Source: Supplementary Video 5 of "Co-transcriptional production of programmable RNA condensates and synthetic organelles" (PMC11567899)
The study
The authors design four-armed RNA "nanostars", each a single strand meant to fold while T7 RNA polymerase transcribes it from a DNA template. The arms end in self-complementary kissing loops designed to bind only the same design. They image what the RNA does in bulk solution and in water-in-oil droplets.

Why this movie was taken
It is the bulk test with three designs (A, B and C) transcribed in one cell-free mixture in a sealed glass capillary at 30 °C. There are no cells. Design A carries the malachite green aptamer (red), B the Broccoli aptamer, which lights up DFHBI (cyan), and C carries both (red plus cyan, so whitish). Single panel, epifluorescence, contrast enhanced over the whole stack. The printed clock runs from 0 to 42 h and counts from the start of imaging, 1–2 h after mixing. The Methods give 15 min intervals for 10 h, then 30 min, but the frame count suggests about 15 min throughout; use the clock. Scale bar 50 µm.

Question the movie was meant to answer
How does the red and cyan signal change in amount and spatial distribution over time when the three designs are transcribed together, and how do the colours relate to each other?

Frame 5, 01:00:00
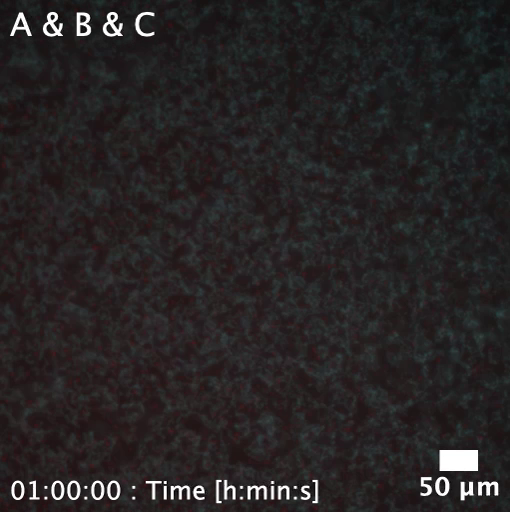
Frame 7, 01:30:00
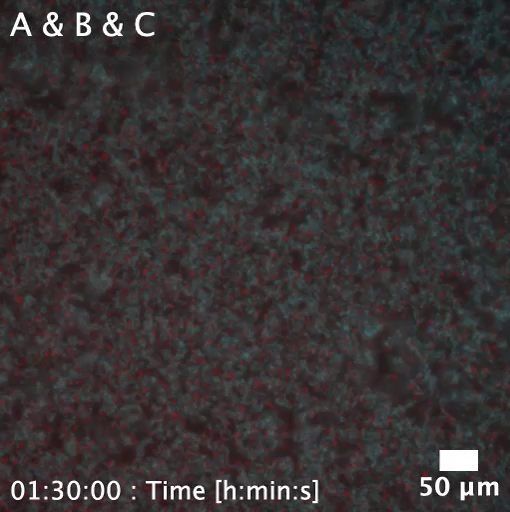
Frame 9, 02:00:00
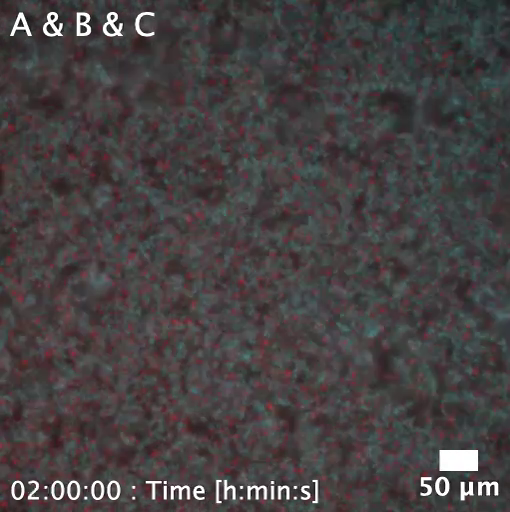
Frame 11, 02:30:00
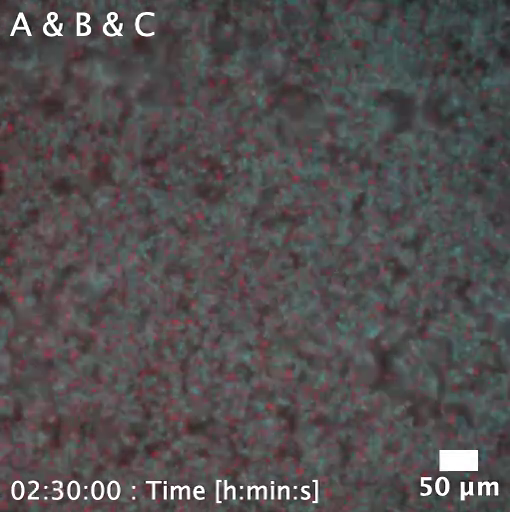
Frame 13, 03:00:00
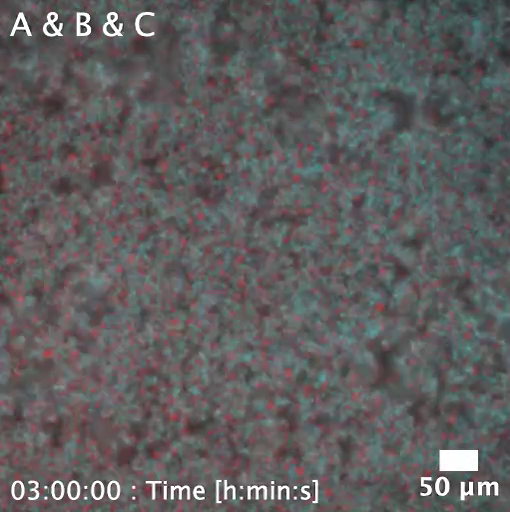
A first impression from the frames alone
Adding a third RNA phase stops the other two from coarsening to their usual size. Seen: from about 2 h the main gaps and many A bodies hold their places, and A reaches only about 25 µm by 42 h. The notes put A and B without C at a median near 80 µm by then. C alone forms a ragged mesh, so inference is that an early C network cages A and B, making a kinetically arrested three-phase emulsion. C sitting at A/B interfaces and blocking fusion would look similar here. Different total RNA per design is a further alternative.

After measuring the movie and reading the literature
A third RNA slows merging of the others
In the one mixture filmed, making a third, slow-relaxing RNA alongside two droplet-forming RNAs goes with droplets that stay small for 42 hours, with merging strongly slowed but not stopped; the paper's supplement already says this.

First, what is missing: no movie has a C titration, late C, or non-sticky C in bulk, and RNA amounts are not known. The size contrast below is seen; its cause is not proven. It rests on one ternary bulk field.

Three RNA designs transcribed together stayed finely divided for 42 h, while A and B without C merged into large drops in 5 of 5 template ratios. The red length scale rose from about 4 to 6 µm with C and from 5 to 31 µm in the 1:1 control, at matched resolution too. A bodies ended at a median of 14 µm (n=465) against 74 µm (n=20). A fairer baseline narrows the gap: A or B with a non-sticky partner plateaus well below A+B.

'Stops' is wrong. A-body number halved from 6 to 42 h, at every detection threshold tried, and mean size rose by half. Gaps held their places from 2 h (correlation 0.5-0.6, null near zero). A bodies mostly did not: after drift correction only 124 of 523 large bodies at 6 h had a match at 42 h (24%, chance 13%), rising to 170 of 278 from 26.5 h.

Why so fine? C alone forms a branched mesh, and early ternary frames show a similar two-colour texture. Replacing C in water-in-oil droplets by a version with the same kissing loops but no aptamers left about a third as many, larger A bodies at 42 h, as Fig. S41 also shows. This points to C's own properties. Against a simple 'stiff C' account, C alone coarsened more than the mixture (4.2 to 20.7 µm), so crowding among three phases must matter too. Against a standing cage or film, C ends as separate round droplets. The droplet comparison showed no size deficit at 6 h. Lower RNA per design is unlikely, since A at a nominal 8 nM template still reached a median of 37 µm. I put slow C plus jamming at 60%, jamming by number alone at 27%.

The source paper already reports the result and names both causes in the Fig. S25 caption, and describes caging and unjamming in A+B. What remains is quantification: continued slow coarsening, and gaps that outlast the bodies around them. Interest is low.

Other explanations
1) Three mutually non-binding phases jam by number alone. About 27%, and likely a contributor in any case. For: A+B jams transiently then frees itself; the paper lists 'the simultaneous presence of multiple orthogonal RNA nanostars' as co-cause; C alone coarsens more than the mixture. Against: A+B+C-tilde is also three phases yet coarser.
2) Less RNA per design (nominally 13 nM template each against 20 nM, if the default 40 nM total applied). About 5%. Against: in Video 3 at A:B 0.25 (nominally 8 nM A-T) A bodies reached median 37, Sauter 49 µm; at ratio 4, B reached median 53 µm. Templates are not RNA amounts, and C could take an unequal share of polymerase.
3) The A+B baseline overstates the effect: with one partner made non-sticky, A or B plateaus earlier, at a chord length near 27 µm against about 60 µm in A+B, with more bodies. True, and the effect of C against a 'single phase' baseline is smaller, but the ternary bodies are still smaller. Not an alternative cause.
4) Interfacial C film: about 4%. No white rims in the confocal still; a sub-resolution film is not excluded.
5) Weak non-specific adhesion, as with PEG or linkers: about 4%, untested.
6) Display or focus artefact: not supported.

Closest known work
Nearest: PMC11567899 (opened; the source paper). Same sample, observation and proposed causes in Fig. S25. What is left as new is only quantification: a size-time curve, continued slow coarsening, and persistence of gaps but not of early A bodies. PMC11289419 (opened, passages): orthogonal RNA nanostar condensates, a variant with no fusion in 3 h and a slowly fusing network; no third phase slowing two others in the passages read. PMC8613291 (opened, passages): simulated chromatin network retards nucleolar coalescence, coarsening exponent about 0.12 quoted from experiment; same idea of a network slowing fusion, but with attractive contacts and in nuclei. PMC12776658 and PMC13507995: abstracts only; phase separation in elastic networks, and crowders stabilising DNA droplets.

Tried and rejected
Blob detection on red alone: sizes dominated by the smallest scale and by false blobs at the 50 µm limit; replaced by R-G with disc controls. First persistence test lacked drift correction; redone with it, values rose by 0-3 points only. First drift script failed on a library argument. Autocorrelation in the synthetic-cell movies follows cell outlines and does not separate conditions. A-blob counts there depend on focus and on slow dye arrival (the C panel's counts rise with time, 221 to 448), so only the late C against C-tilde contrast is used. Local red-green correlation is an indirect sign of C, since focus and B or A overlap also change it. Less RNA as the main cause and display scaling rejected. Five literature searches gave no closer case.

